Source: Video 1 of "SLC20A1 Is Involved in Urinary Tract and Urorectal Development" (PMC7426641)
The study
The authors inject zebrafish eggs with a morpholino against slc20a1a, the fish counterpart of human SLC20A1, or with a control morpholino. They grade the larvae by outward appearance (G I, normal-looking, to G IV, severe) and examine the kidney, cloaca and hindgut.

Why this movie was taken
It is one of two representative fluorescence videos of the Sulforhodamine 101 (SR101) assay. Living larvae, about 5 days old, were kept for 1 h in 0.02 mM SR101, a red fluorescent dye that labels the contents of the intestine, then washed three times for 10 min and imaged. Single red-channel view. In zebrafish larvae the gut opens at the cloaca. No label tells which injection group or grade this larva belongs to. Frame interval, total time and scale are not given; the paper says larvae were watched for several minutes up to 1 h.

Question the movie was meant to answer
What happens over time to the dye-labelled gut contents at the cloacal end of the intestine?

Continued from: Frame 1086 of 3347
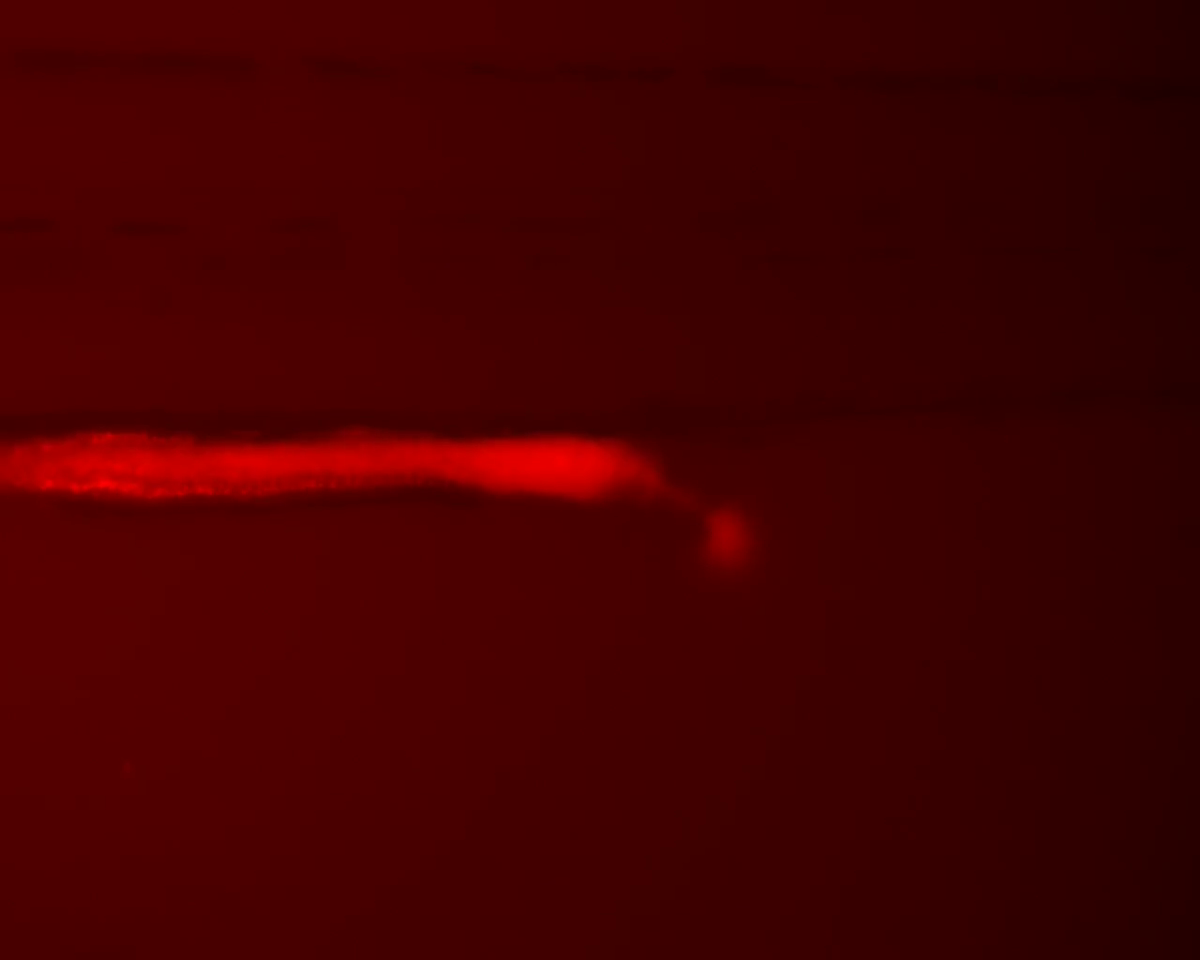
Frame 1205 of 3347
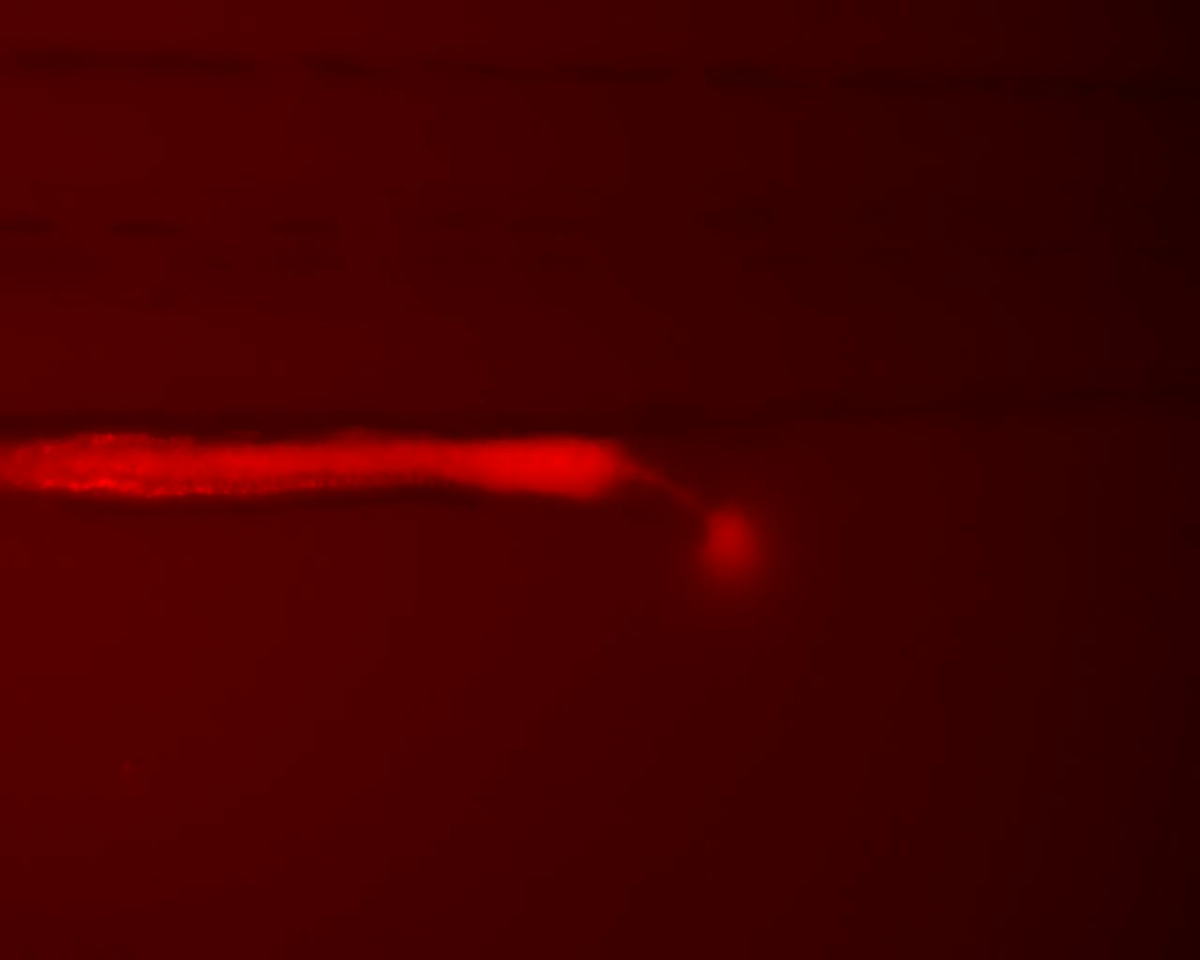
The hindgut keeps draining through its outlet while the wall at the canal's entrance closes in. The broad taper of SR101-labelled contents narrows, most clearly late in the interval, into a thin strand. The strand's outer part becomes more distinct, and the cloud beyond it brightens and gains a wide, faint halo, mainly ventrally and tailward.

The column pays for the cloud. It dims and slims slightly along its whole visible length, including the waist, and its loss since the release began, somewhat over a tenth of its signal, roughly matches what the cloud has gained. That match strongly favours transfer out of the gut. The uniform slimming suggests that the whole hindgut drains under general wall tone or elastic recoil, with circular muscle at the entrance squeezing only the last part along the canal.

The halo fades without a boundary, which favours dye diffusing into still medium outside the cloaca over pooling in a closed chamber; out-of-focus light could add to the blur. The cloud does not shoot away as a jet, so outflow is slow. No local constriction travels along the gut. The outlet is very probably open, but most contents are retained.

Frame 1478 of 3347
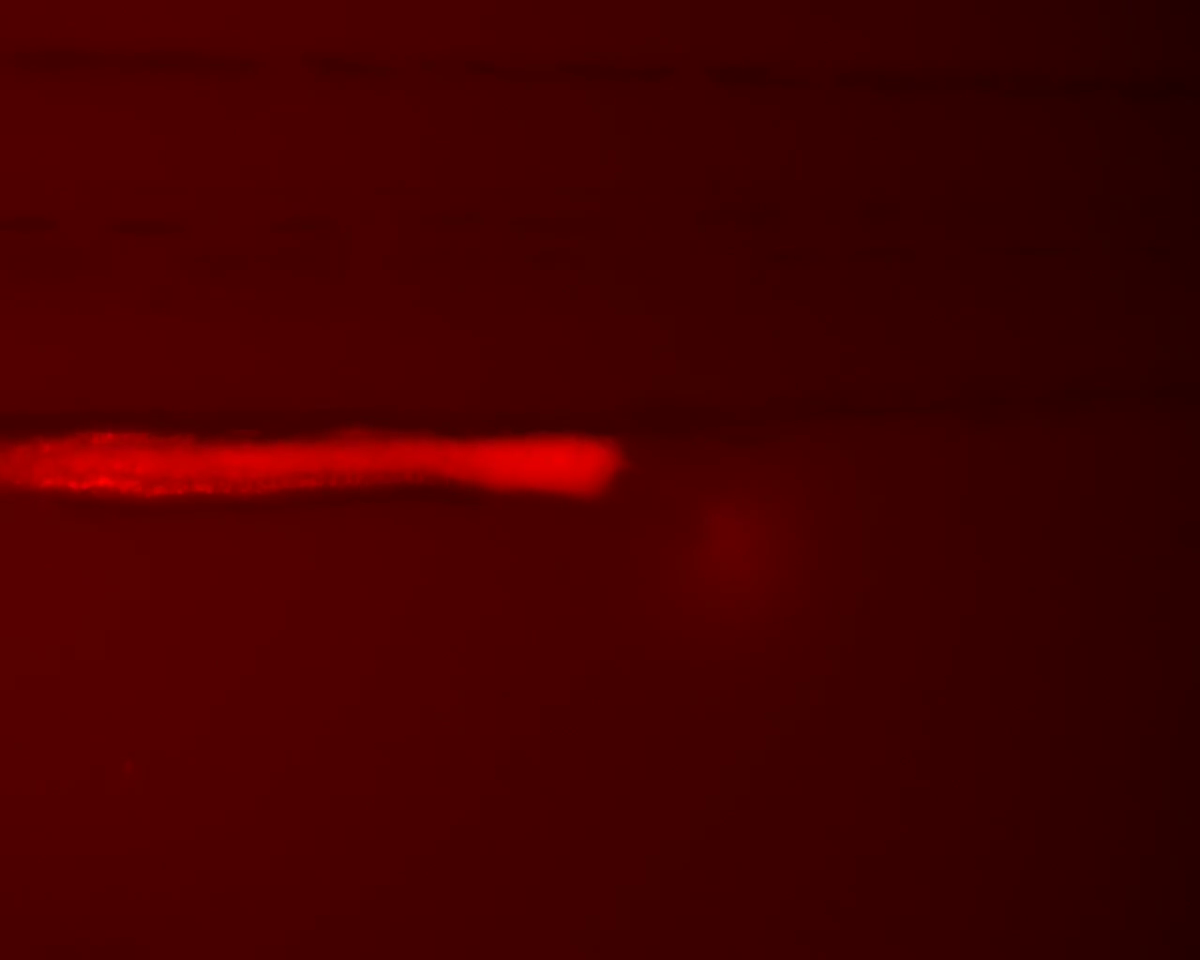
The outlet of the hindgut has shut again, ending this release, and the released contents are dispersing. The strand of SR101-labelled fluid in the terminal canal fades within roughly the first third of the interval, leaving only a short point at the column's dorsal corner. The canal has therefore emptied and probably closed from its entrance, as tone in its circular muscle returned.

Without supply, the cloud's core drops to about a third of its brightness while the cloud widens at a steady rate, nearly tripling in area. Steady growth in area is what diffusion in still medium produces, and it strengthens the case that the dye lies outside the cloaca; a closed chamber should have kept it. The brightest point stays by the outlet, but the cloud as a whole spreads ventrally and tailward, as expected if the body bounds it on the other side. Bleaching alone would not widen the halo, and the column now holds its signal. The faint remaining core may be residue at the opening.

The column keeps its length, waist and marginal granules, with no propulsive wave. The outlet thus opens and closes, but this episode released only about a seventh of the visible contents; a narrowed outlet is still possible.

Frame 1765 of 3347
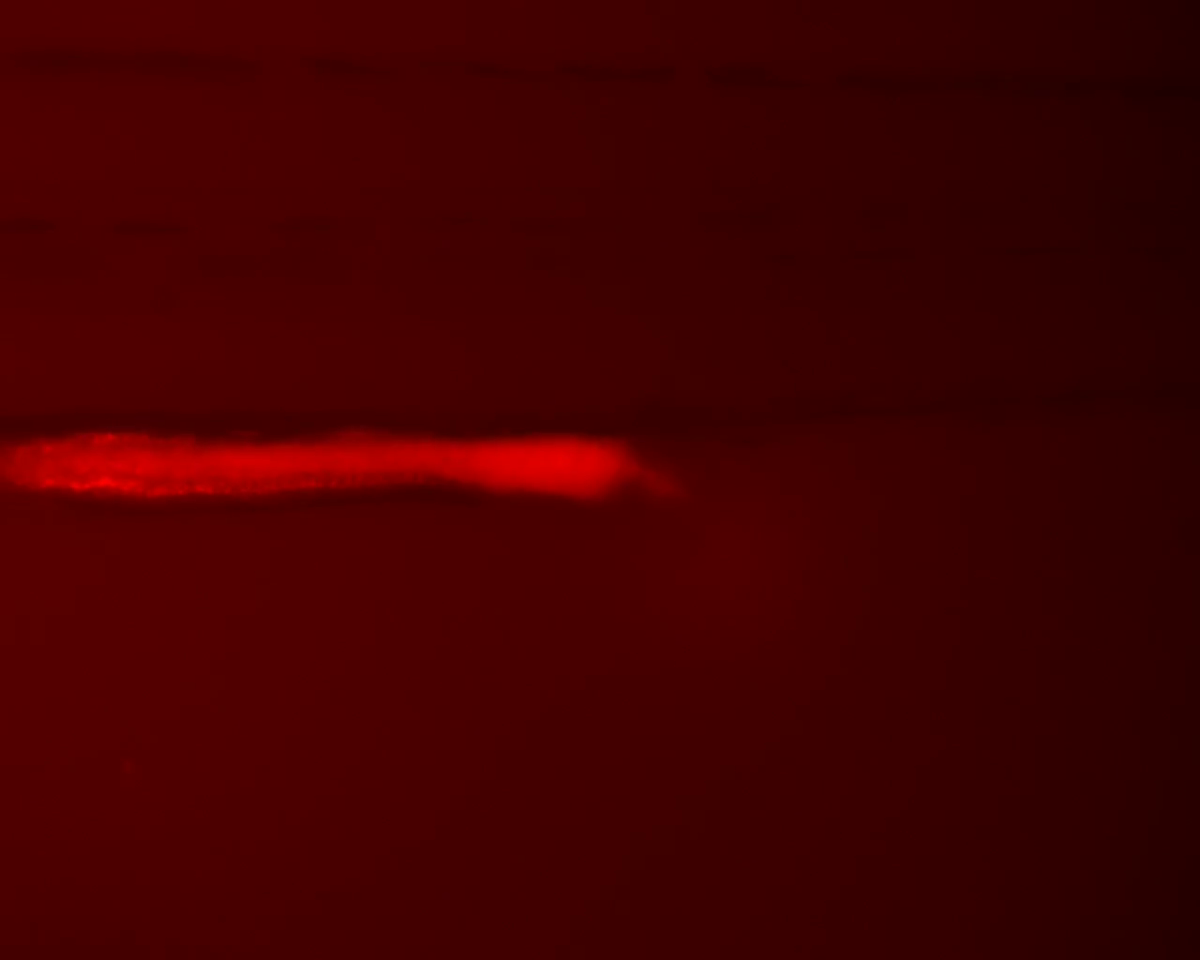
The terminal canal is filling again, so the outlet repeats its earlier behaviour. For most of the interval the hindgut stays shut behind the same short point. Then a faint thread of SR101-labelled contents leaves the dorsal corner and quickly brightens into a strand directed ventrally and tailward, along the path used before the first release. The column's end also rounds slightly beside the ventral shoulder, as if the wall there were yielding.

The likely cause is renewed relaxation of circular muscle at the canal's entrance, letting stored pressure push fluid in. The waist and marginal granules hold still, so no propulsive wave triggers it; only after the canal has begun to fill does the head end of the column start to dim and narrow. Counting the filling at the start of the movie, which led to no visible release, this is the third, and the canal was fullest roughly 900 frames apart the first two times. That suggests recurring changes in tone, though not yet a regular rhythm.

The old cloud has thinned to a faint, very wide haze without refilling, as expected for dye dispersing outside the body. The new strand stops short of the cloud's former centre, so it probably lies inside the canal, and a second release has not been shown.

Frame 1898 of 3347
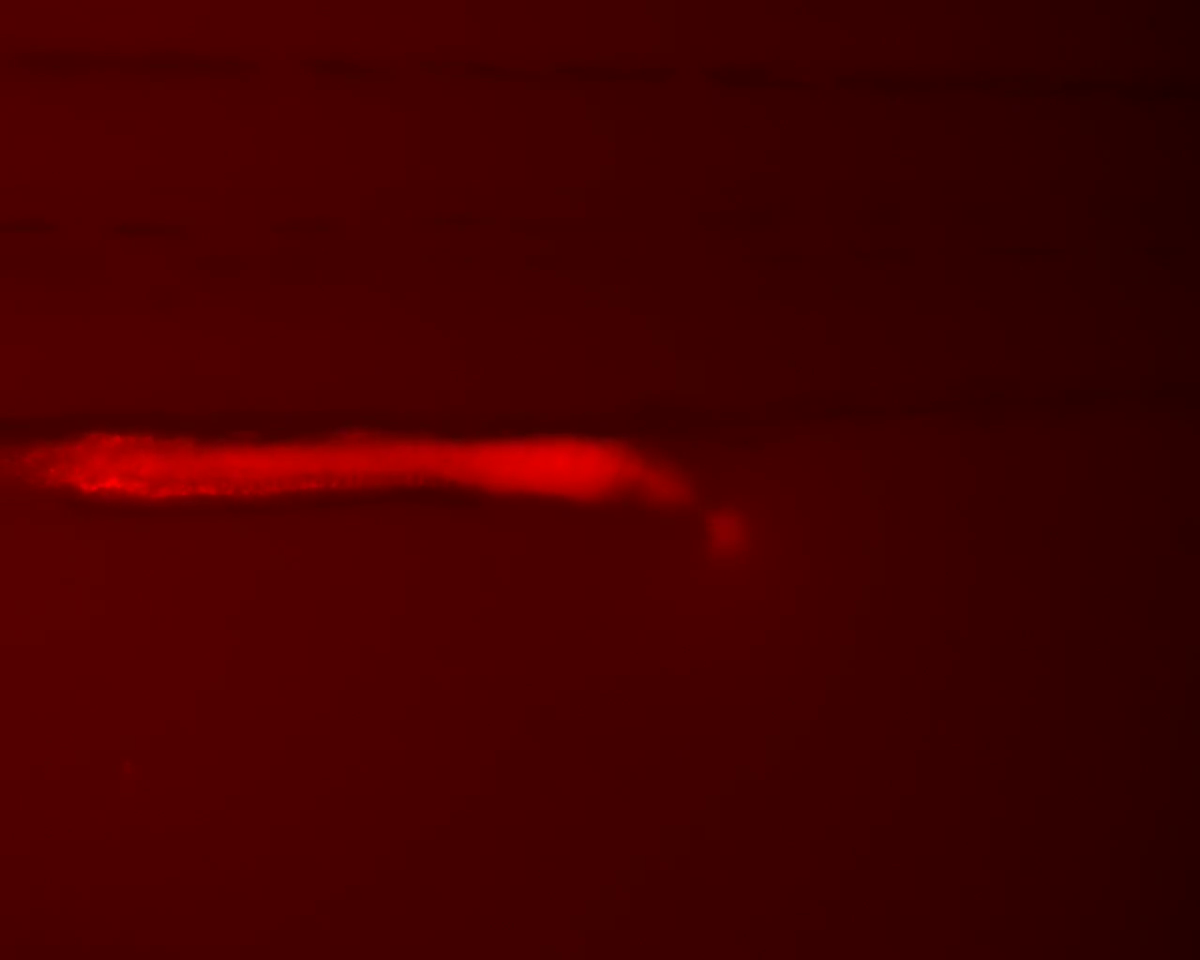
The hindgut releases a second small dose, and this time its forward part is constricting. At the head end of the visible segment, the SR101-labelled column narrows and dims into a faint tip. The narrowing spreads tailward from the head edge over roughly one and a half column widths, taking in the foremost marginal granules and leaving those behind them in place. The canal's strand meanwhile thickens and lengthens, then a spot forms beyond it, ventral and tailward, and grows brighter and larger. A dim neck still separates the two, so the last passage is probably very narrow.

This is the first candidate for a propulsive contraction in view: circular muscle further forward is probably squeezing contents out of that stretch, and the constriction advances in the tailward direction. It could raise pressure while the outlet relaxes. It cannot have started the canal's filling, which began slightly earlier, and it stops well ahead of the unchanged waist, so any link to the release rests on timing. Contents slipping headward could also thin that end.

The spot lies near where the first cloud formed, which supports a repeatedly usable opening, but the column remains largely full.

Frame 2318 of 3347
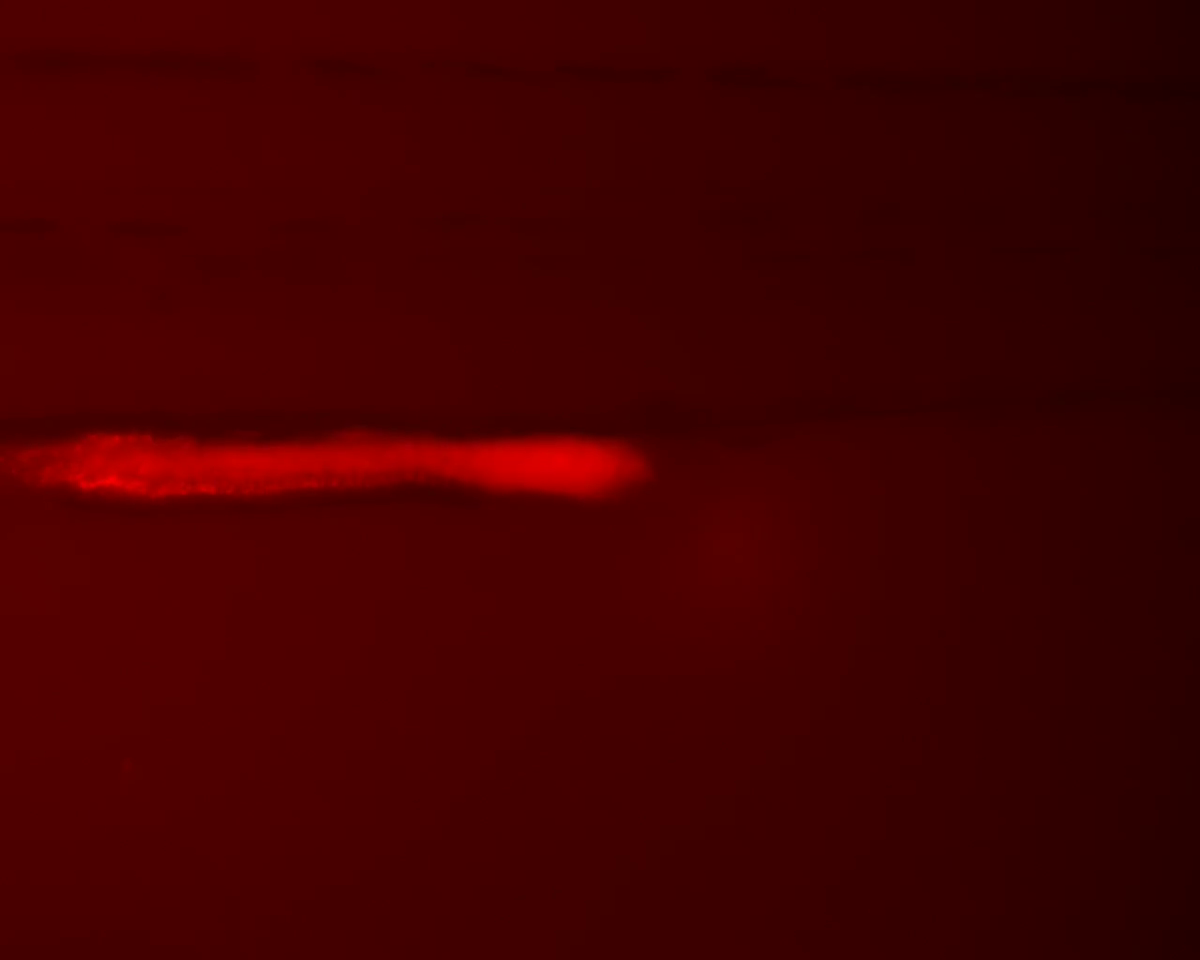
The hindgut finishes its second small release and shuts its outlet again. The spot of SR101-labelled fluid first brightens and gains a halo while the strand thins, so the canal is probably still squeezing fluid out. The strand then shortens from its outer end back to the column, leaving a blunt cone, while the cloud dims and widens until it is barely visible. The canal therefore probably closes near the opening and returns its last contents headward, unlike the first closure, which seemed to begin at the entrance.

Further forward, the constriction holds. The head end of the column narrows a little more, then reopens only slightly and stays far thinner than before the release. It does not advance further tailward, so it is a sustained, stalled contraction rather than a wave that swept the hindgut, and it does not by itself explain how the release ended.

This cloud carried roughly two-fifths as much dye as the first, and the rest of the column again loses a little signal along its length as the cloud fills. Both clouds dispersed similarly, supporting true release through an open cloaca. The terminal bulge stays nearly full, so the outlet cycles open and shut but delivers small doses; a narrowed outlet remains possible.

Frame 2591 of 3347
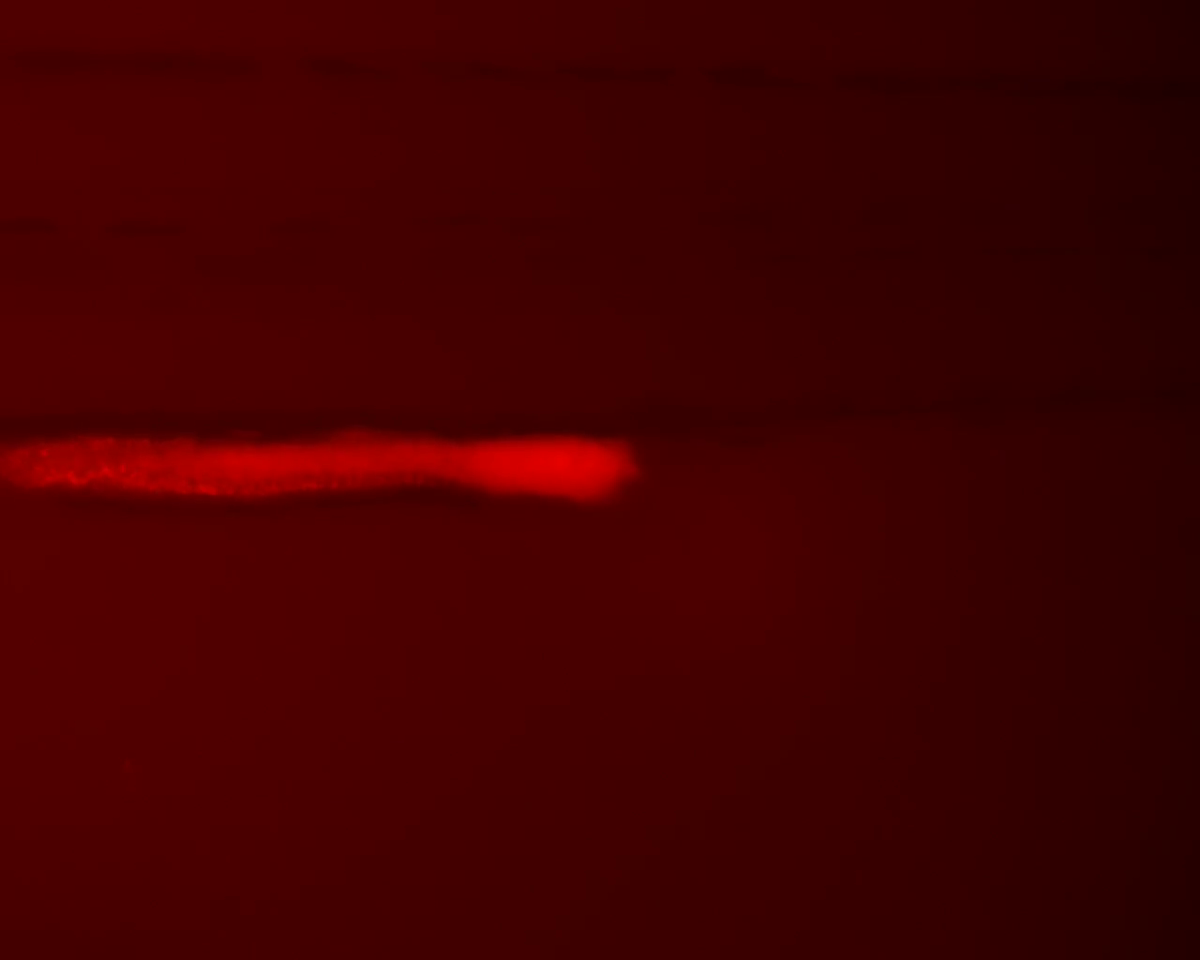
The hindgut keeps its outlet closed while the constriction in its forward part moves tailward late in the interval. The head end, which had been pinched since the second release, refills and widens, while the stretch just behind it dims and narrows and the ventral bulge shifts tailward. Circular muscle is therefore probably relaxing in front and contracting behind, which is how a propulsive wave travels. In the newly narrowed stretch the marginal granules become a looser mesh across the width, probably because dye in folds or enterocytes shows better once the lumen is squeezed.

The contents seem to go partly tailward: the column ahead of the waist and the terminal bulge brighten slightly as the constriction moves. Some fluid may also pass headward into the reopened end, as in mixing, and a turn or change in depth of the gut is possible. This is the best candidate yet for propulsion, though the constriction is still far from the outlet.

The terminal end meanwhile draws back gradually into a squarer shape with a short point, as before the first release. The old cloud fades almost completely and no new dye emerges, so this activity has not yet produced a release.

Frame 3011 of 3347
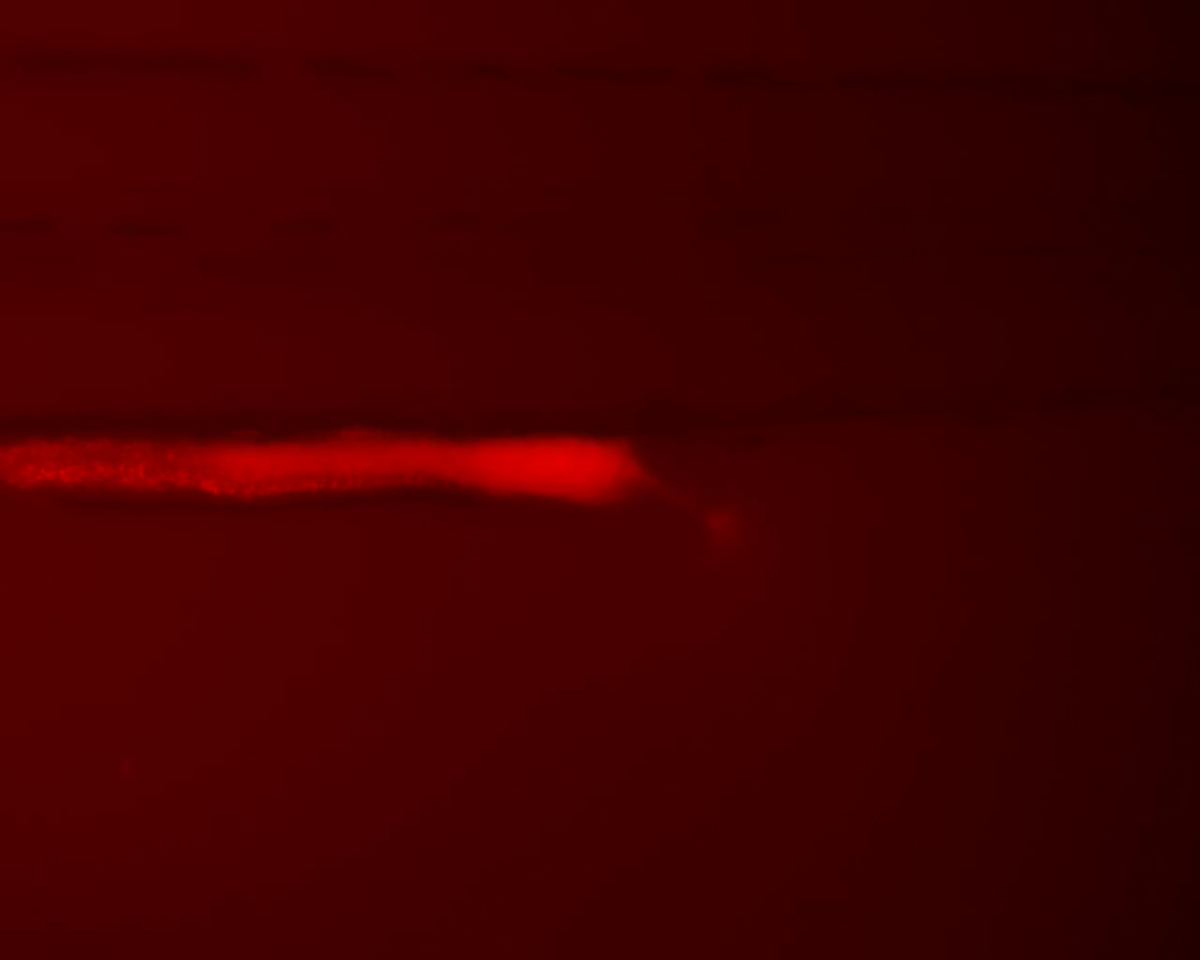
The hindgut makes a third, very small release, and this time a forward constriction clearly comes first. Early in the interval the narrowed stretch tightens and its tailward edge advances to about three column widths from the visible head end, then stops. The terminal bulge brightens slightly to a maximum at about the same time, so the constriction probably pushes contents tailward and loads the outlet. It never reaches the waist.

The outlet at first stays shut behind its short point. The terminal canal then fills as a ventrally directed stub of SR101-labelled contents, which holds for a while, as if the canal's entrance relaxes before its outer end. Late in the interval the stub lengthens into a strand with a spot beyond it. The strand then thins while the spot grows and spreads ventrally, so the canal is probably squeezing its load out through the opening.

With the filling at the start of the movie, the canal has now filled four times, roughly 900 frames apart. That makes a slow, recurring cycle of outlet tone more likely, though four events cannot prove a rhythm. The first release came without any forward constriction, so the outlet does not seem to need one. The terminal bulge remains nearly full, so emptying is still inefficient.

